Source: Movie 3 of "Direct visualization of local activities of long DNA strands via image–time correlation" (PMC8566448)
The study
The authors film single, long DNA molecules from bacteriophage T4 in a propanol–water solution containing an antagonistic salt (one ion hydrophobic, the other hydrophilic), and use pixel-by-pixel correlation of intensity over time to quantify how the molecules fluctuate.

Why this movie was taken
It is one of a set of recordings at low salt (1 mM PPh4Cl, with a hydrophobic cation) used for the correlation analysis. There are no cells: this is purified T4 DNA (166 kbp, contour length 57 µm) stained with the dye YOYO-1 and seen by fluorescence microscopy with a 100x oil objective at about 25 °C. The camera was black and white; the colours are added, green for high fluorescence and blue for background. The dye can bleach. This is a single panel, a 394 x 394 pixel central crop of a larger field (dataset 8), chosen because it contains a few strands attached to one another. The camera sampled at about 30 frames per second; there is no printed clock or scale bar.

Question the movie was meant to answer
Do the shapes, positions and mutual arrangement of several neighbouring DNA strands change over time, and if so how?

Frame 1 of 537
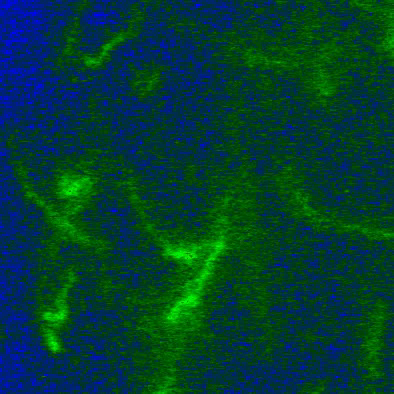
The system is purified T4 DNA, with no cells or proteins to move it. Each intact 57 µm double helix is a negatively charged polymer that is stiff over about 50 nm in ordinary buffers but flexible over micrometres, so a free molecule coils and thermal collisions keep rearranging it. Charge repulsion swells the coil, while cations screen it; hydrophobic PPh4+, at only 1 mM here, may also associate with DNA and alter how the propanol–water mixture solvates it. The recording probes how far neighbouring strands bend, shift and rearrange when some are attached to one another. YOYO-1 signal reports local DNA amount, modified by focus and bleaching.

At the start, the DNA is mostly elongated rather than collapsed into globules. Two bright segments converge in a hooked, V-like arrangement with fainter extensions, suggesting attached strands or one sharply folded molecule; a crossing in projection could look similar. To its left, one strand is kinked, with dense stretches near one end that are probably folded or overlapping DNA, and a compact patch lies beside a thin, extended strand. Fainter, diffuse strands elsewhere probably lie partly out of focus. A single frame cannot show which segments are mobile, or whether attachment or flow holds them extended.

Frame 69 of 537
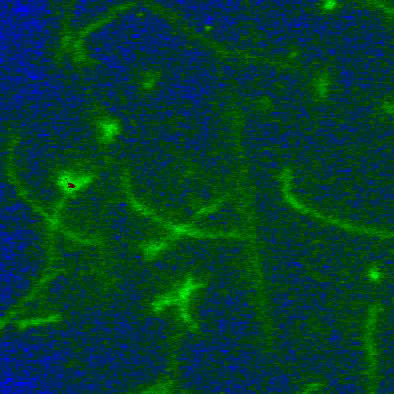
Weak drift, on top of thermal motion, is carrying free DNA past a framework of strands that largely hold their places. Within about a second the dense lower stretch of the central V parts from the strands above it, and a compact, intense coil pinches off from their junction. This weakens the earlier idea that the whole V was one attached or folded unit; overlap in projection or a brief contact fits better, though a break cannot be excluded. The upper strands then resolve into an X: a long arc stays in place while a shorter, brighter strand swings across it. The detached lower DNA stays nearby, opening from a rod into a branched shape, probably several folded or associated segments.

The pinched-off coil loosens and fades as it moves toward the lower left. A second compact coil enters at the top and travels the same way for over a second, passing a faint spot that does not move. Two free molecules sharing a direction while held DNA stays put suggests solvent flow rather than diffusion alone.

At lower left, the dense end of the free-looking strand curls into a hook, which parts into a thin strand and a short rod beside it: a break, or two overlapping molecules separating. The arc at right and the strand beside the compact patch only bend modestly, as expected if they are held at a few points, probably on glass or other DNA.

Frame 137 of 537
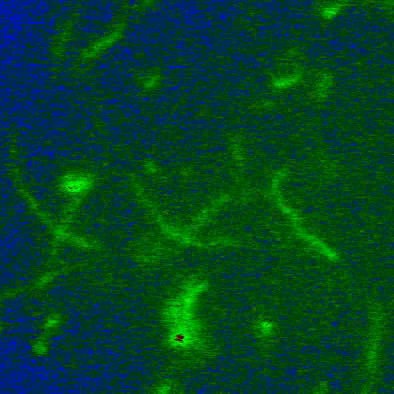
Several stretched strands lose tension over about two seconds, so the framework I called stable holds only temporarily. The faint arc along the top vanishes first, leaving short, dense remnants near both former ends. Next the long strand right of the X gives way: within about 0.15 s its lower part draws down into a short rod, leaving a stub above. A compact coil drifting in from the right reaches that remnant and the two become one dense spot near the strand's former lower end. Finally, the right arc shortens within about 0.4 s, its far end thickening while its upper end stays put. Entropic recoil explains all three: a stretched chain that breaks or loses an anchor gathers into coils, packing more dye into less length. YOYO-1 is known to promote light-induced DNA breakage, but detachment is also possible where only one remnant is seen.

Free DNA keeps drifting toward the lower left. The coil that entered at the top reaches the compact patch, brightens it for about a quarter of a second, and the patch then returns to its earlier form, so this looks like passage rather than capture. A diffuse coil crosses the right arc and the X at about two thirds of the field width per second and overlaps the branched DNA, making a denser, elongated mass; overlap or true association remains unresolved. The long arc of the X stays held while its shorter partner keeps moving.

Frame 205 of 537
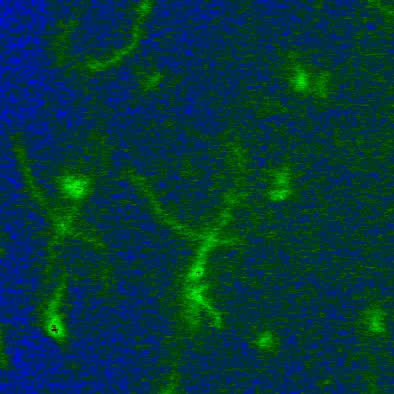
Held strands break and recoil over about 2.3 s, while mobile strands find new neighbours. The right arc parts along its length within about 0.1 s: the upper piece recoils to a short rod that swings about its still-held upper end, while the lower piece contracts into a compact coil and drifts away down and left. A gap opening in the middle, with DNA on both sides of it, is better explained by breakage than by loss of an anchor, though two overlapping molecules slipping apart could look alike. A smaller coil beside the arc drifts the same way. The strand at far lower right stays extended for most of the interval, then gathers near its upper end within about 0.4 s. This quick, one-sided collapse fits loss of one anchor or breakage, not slow compaction by PPh4+.

In the X, the mobile strand slides or swings down across the held arc and meets the branched DNA. Together they form a loop, then a dense knot, then a forked tail, suggesting association, though overlap remains possible. Before this, a compact coil leaves the branched mass downward and to the left, so the earlier merger was probably only overlap or brief contact. At lower left, a pivoting strand similarly meets a small coil, ending as a dense head with a tail.

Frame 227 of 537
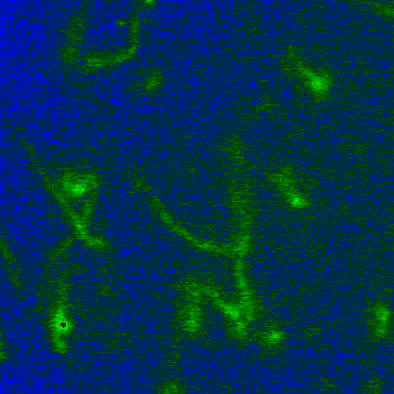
Thermal motion folds and reopens the DNA joined at the X, showing that its dense knot was a loose tangle rather than a condensed globule, and the drift begins to turn. Over about 0.7 s, the combined mass goes from rod to zigzag to a compact cloud, then within about 0.2 s unfolds into a thin N-shaped path below the mobile strand. The apparent continuity of this path strengthens the case for association, though overlapping strands could still mimic it. The mobile strand straightens, and its crossing with the arc shifts right and downward, the arc bending with it, so the two strands are probably hooked or stuck together there.

In the last quarter of a second the short chain left at the right arc's upper anchor, until now trailing downward or to the lower left, swings to point down and right. It alternates between rod and coil without leaving, as a tethered, relaxed chain should. Its swing and the rightward shift of the crossing together suggest that the solvent flow is changing direction, not that either strand moves by itself.

The strand beside the compact patch also bows toward it, forming a small triangle with a limb from the patch, whose core stays put.

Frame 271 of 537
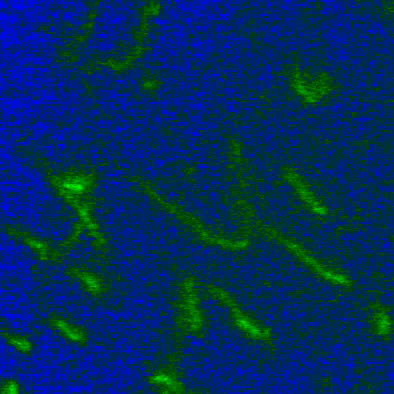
The flow turns, and the remaining chains swing into a common line over about 1.5 s. Strands that pointed every which way now lie along one diagonal, many denser toward their lower right ends, and loose pieces drift that way instead of to the lower left. Weak solvent flow explains this better than thermal motion: tension falls toward the free end of a tethered chain, so more DNA gathers there.

The turn also pulls neighbours apart. The N-shaped DNA separates from the mobile strand almost at once, leaving two limbs of an inverted V, so overlap or brief contact explains it better than lasting association. The mobile strand then swings away to the right about its upper end and its crossing with the arc opens; any hook there was reversible.

At lower left, the dense head resolves into a short, separate rod and a long strand, which thins as it extends along the flow. It then parts within a frame or two: its far end rounds into a compact coil and drifts off downstream, while the piece left upstream shortens, loops briefly and becomes a short rod. Recoil on one side and a departing fragment on the other favour breakage under tension, though two overlapping molecules slipping apart would look similar.

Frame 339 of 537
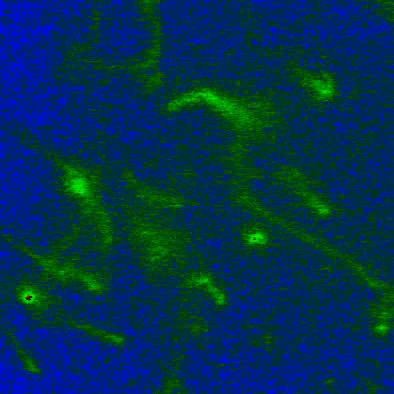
Flow toward the lower right carries free DNA across the field while tethered chains stretch along it. Over about 2.3 s, the long strand at right, which is the mobile strand of the X, thins as its free end extends down and right, often ending in a dense bead, where tension is lowest. Late on, a bright mass enters at the top and over about 0.8 s moves down and right, opening into a long hook, at about half the field width per second and too directed for diffusion alone. A diffuse coil comes in at the left edge, crosses the compact patch and continues down and right, leaving the patch behind. An intense, compact spot follows it in from the same edge lower down.

Other chains give way. The inverted V's right limb stretches, then parts within a frame or so: a short stub stays near the apex while a rod drifts off along the flow and is gone within about 0.2 s. The X's long arc, held until then, opens in its middle within about 0.1 s, leaving a faint streak near its upper end and a compact coil near its lower one. The coil was already forming at the arc's lower end while the line was still continuous, so recoil onto that end is likelier than a new arrival. Breakage under tension would explain both losses, since DNA remains on each side of the gap.

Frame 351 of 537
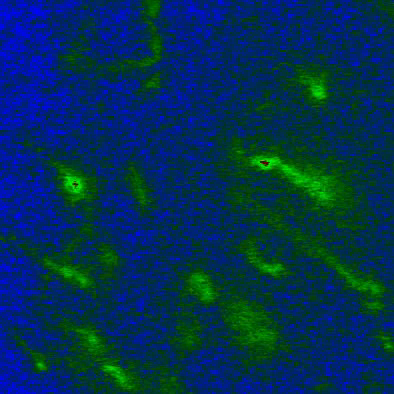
Weak flow continues to carry free DNA down and right, now clearly separating it from tethered chains. Over about 0.4 s, the diffuse cloud passes across a short rod that stays put, so their overlap leaves no lasting attachment. The intense spot at lower left quickly loosens into a broad cloud, then travels along the flow and probably ends as the short rod farther down. It was therefore a mobile, loose coil, perhaps briefly seen end-on, rather than a condensed globule or the recoiled end of a held chain.

The X arc's supposed remnants move far less: the upper streak shortens and swings about its upper end, while the lower coil shifts slightly and opens into a hook. This favours breakage and recoil over a passing arrival, though a snagged newcomer remains possible. The large hook's dense trailing end catches up with its front, which now overlaps a tethered strand; whether they have joined is unresolved.

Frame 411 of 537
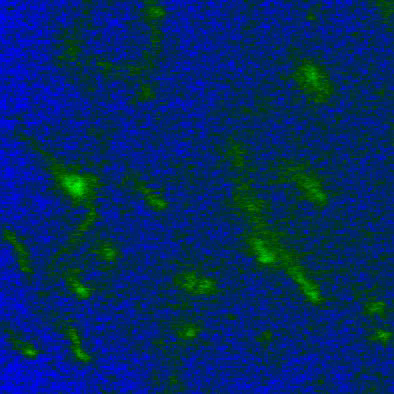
Free DNA is swept clear while the chains left behind stay tethered and loosen. Within about 0.7 s the large hook slides off down and right, leaving a short rod that keeps swinging in place. Their overlap was therefore passing contact at most. The diffuse cloud leaves too, and no comparably bright mass follows.

The long strand at right at first stays stretched, then over about a second its free end draws back by roughly a quarter and swings steeper while its upper end holds. The other chains also steepen and align less closely, so flow has probably weakened or turned slightly, letting entropy shorten them. The small hook from the X arc overlaps this strand, separates into a parallel limb, then lines up with it again, so any attachment is unproven.

At lower left, two rods lie end to end, so closely that they can pass for one strand, then separate. The upper one meets the thin strand below the compact patch, then draws back and steepens toward its upstream end, while the lower one shortens to a compact rod. Two separately tethered chains slackening together would explain this more simply than a break, since no fragment leaves. The patch core stays put.

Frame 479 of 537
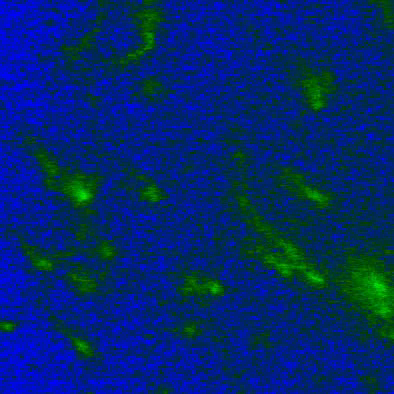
The flow slackens a little longer and then pulls the chains out again as loose DNA rides through. For most of the first second the long strand at right keeps shortening and its neighbours stay steep; it then lengthens and lies closer to the flow line as a diffuse cloud appears inside the U-shaped DNA at the top. The cloud crosses to the lower right edge in about 1.1 s, overlapping the long strand and its neighbour on the way. Both are still there once it has passed, so it neither carried them off nor visibly stuck. The cloud is probably a loose coil or several molecules, out of focus and farther from the glass, where flow is faster.

Before it arrived, those two chains forked, met at their free ends in a closed loop, then reopened into parallel limbs within about 0.4 s: reversible contact or overlap. At lower left, two rods likewise line up as one long strand, then separate.

The lowest rod near the edge parts: its dense far end becomes a compact spot that drifts off down and right within about 0.3 s, while the upstream remainder draws back to a short, compact piece at the edge. A departing fragment and recoil toward an upstream anchor together favour breakage, although overlapping molecules could also have slipped apart. The compact patch's core holds.

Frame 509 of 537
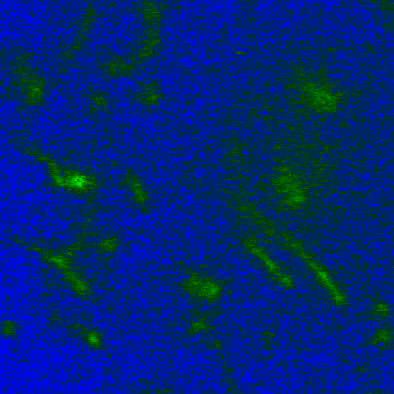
Flow carries the cloud out past the right edge within about 0.2 s, and the chains left behind keep fluctuating on their tethers with no lasting rearrangement. The long strand and its neighbour close and reopen their loop again within about a second, ending as two parallel limbs. Repeated parting this easily argues against a stable join along their lengths, though a shared anchor upstream remains possible.

The strand above them stretches, swings steeper, then becomes a looser coil; faint out-of-focus haze crosses the same region about then, so part of its blurring may not be its own. The lowest rod at lower left draws in from its free end to a compact spot. Both fit a tethered chain alternating between flow stretching and entropic shortening. The two rods at lower left line up again and meet the thin strand below the patch, making a Y; given their earlier partings, overlap is as likely as attachment.

The patch's core shifts slightly and spreads before tightening again, so it is probably a tethered coil rather than a fixed deposit, as "stays put" implied. A faint coil newly appears at upper left, drifting in or coming into focus.

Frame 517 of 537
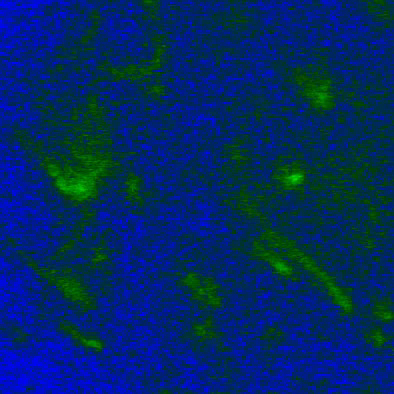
Flow delivers a loose coil to the tethered compact patch, while nearby chains keep alternating between stretching and recoil. Over about a quarter of a second, the faint coil from upper left moves down and right, spreading and dimming as it goes, so it was drifting in rather than merely coming into focus. A broader diffuse cloud then lies across the patch, turning it into a V-shaped mass. The cloud is probably that coil, though its greater extent allows a second out-of-focus molecule. Earlier clouds passed over tethered DNA without sticking, so overlap is the safer reading for now.

The loose coil above the long strand tightens into a compact spot, drawing up against the flow, as a chain recoiling toward an upstream anchor should. Conversely, the lowest rod at lower left reopens from its compact spot, so that collapse was reversible rather than condensation. The two parallel limbs swing apart, then draw close again near their upstream ends, still without evidence of a lasting join.

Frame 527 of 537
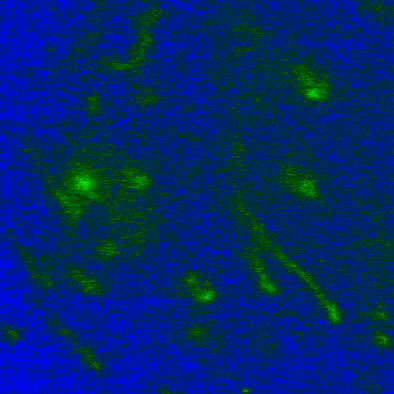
Flow carries the cloud off the tethered patch, so their V-shaped mass was again overlap rather than capture. Within about a third of a second the diffuse DNA shifts down and right and thins out beyond the patch, whose core tightens back into a compact spot in nearly the same place. The thin strand below it, clearly extended at first, is then lost, leaving a blurred stub beside the core; recoil or a swing out of focus would both fit.

The long strand at lower left abruptly separates into two pieces again, the downstream one briefly balling up before lengthening. This repeats their earlier partings, so neither alignment nor parting need mean joining or breakage.

The compact spot above the long strand reopens into a short rod along the flow, showing that its recoil too was reversible. The two parallel limbs touch, then splay into a narrow fork that converges upstream, modestly favouring closely spaced or shared anchors.

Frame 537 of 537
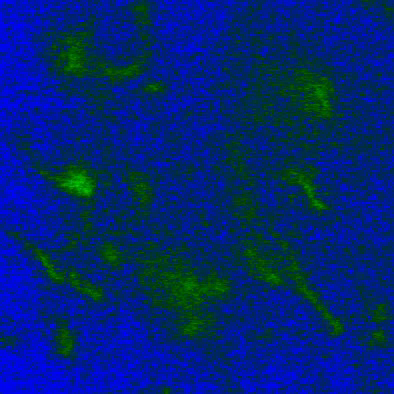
The recording ends with the same balance: flow moves loose DNA through, while tethered chains stretch, recoil and stay. Over a third of a second, the diffuse cloud travels on from the patch, spreading over the short rods downstream; whether they will part again is unseen. Another loose coil enters at upper left and comes to lie beside the U-shaped DNA, whose lower limb had briefly drawn in; contact and overlap look alike here.

The patch's core draws out a tapering tail upstream, suggesting a coil at the downstream end of a chain anchored up and left. The two lower-left pieces ball up separately, then extend and nearly line up end to end, while the lowest rod shortens upstream. The short rod above the fork lengthens and kinks, and the fork's limbs blur and narrow.

Shapes and neighbours therefore change within tenths of a second, but positions change mainly when DNA is untethered or loses tension. No contact here proves lasting attachment, and no chain visibly condenses irreversibly.

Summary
This system is purified DNA moved by thermal collisions, tension and, apparently, weak solvent flow throughout. At the start most strands were extended, several apparently held at both ends, probably on glass or other DNA, while free coils drifted toward the lower left. By about 2.3 s (frame 69) the central V had parted and an X of crossing strands had appeared. Between about 2.3 and 6.8 s several stretched strands gave way and recoiled within tenths of a second; the right arc visibly parted along its length at about 5 s. The mobile strand and branched DNA then overlapped as a loose tangle, which unfolded at about 7.5 s. Between about 7 and 8.5 s the drift turned to the lower right, and tethered chains swung into that line while the mobile strand and its neighbours separated. More chains parted at about 8.4, 10.9, 11.1 and 14.4 s. The chains slackened briefly between about 12.5 and 14.6 s, and to the end (about 17.9 s) kept stretching, recoiling and reopening near their upstream ends as free coils passed. The overall signal first rose, then fell mostly between about 5 and 9 s. This was mainly diffuse background clearing, since lastingly held spots changed little; it is not a measure of YOYO-1 bleaching.

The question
Yes: shapes, positions and mutual arrangement all change. Shapes change fastest: rods fold, coil and reopen within tenths of a second (frames 205–227 and 509–537). Positions change mainly when DNA is free and drifts through (frames 27–150, 319–372 and 445–537), or when a held strand gives way (frames 69–205, 251–258, 326–339 and 430–441). Mutual arrangement changes most when the flow turns (frames 217–260): scattered orientations become one shared direction, and crossings open. Smaller rearrangements follow as strands meet and part. The movie does not separate true attachment from overlap, or measure flow independently of the DNA it carries. Without matched recordings at other salt concentrations, it cannot show what 1 mM PPh4Cl contributes.

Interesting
1. Extended strands part suddenly and mostly do not re-form (frames 97–101, 150–155, 251–258, 326–339 and 430–441). In several cases DNA remains upstream while a fragment drifts off downstream, which favours breakage over a released anchor, although overlapping molecules slipping apart could look similar. Light-induced cleavage of YOYO-1-stained DNA is a recognised risk (PMC5687005). I am fairly sure of the recoil, less of the cause. Varying light dose and adding oxygen scavengers would test photodamage; end-labelling would show which points let go.

2. Tethered chains alternate between stretched and compact states under apparent flow, including the lowest rod at lower left and the chain above the fork (frames 479–537). Tethered DNA in steady shear flow is known to show large fluctuations in extension (PMC12377632), so this could be ordinary polymer dynamics. I am moderately sure; motion out of focus or unsteady flow could mimic it. Tracking beads alongside chains with known end tethers would test it.

3. The drift turns by roughly a right angle within about 1.5 s, and every tethered chain follows (frames 217–260). Held spots do not shift with it, so it is not stage motion. Leakage, evaporation or convection in the sample could drive it, but nothing here reports which. Neighbours that looked joined come apart during the turn, so the flow acts as an accidental pull test; many contacts were probably overlap. Controlled flow with two-colour DNA and depth-resolved imaging, measuring contact lifetimes across salt concentrations, would test whether PPh4+ ever holds strands together.

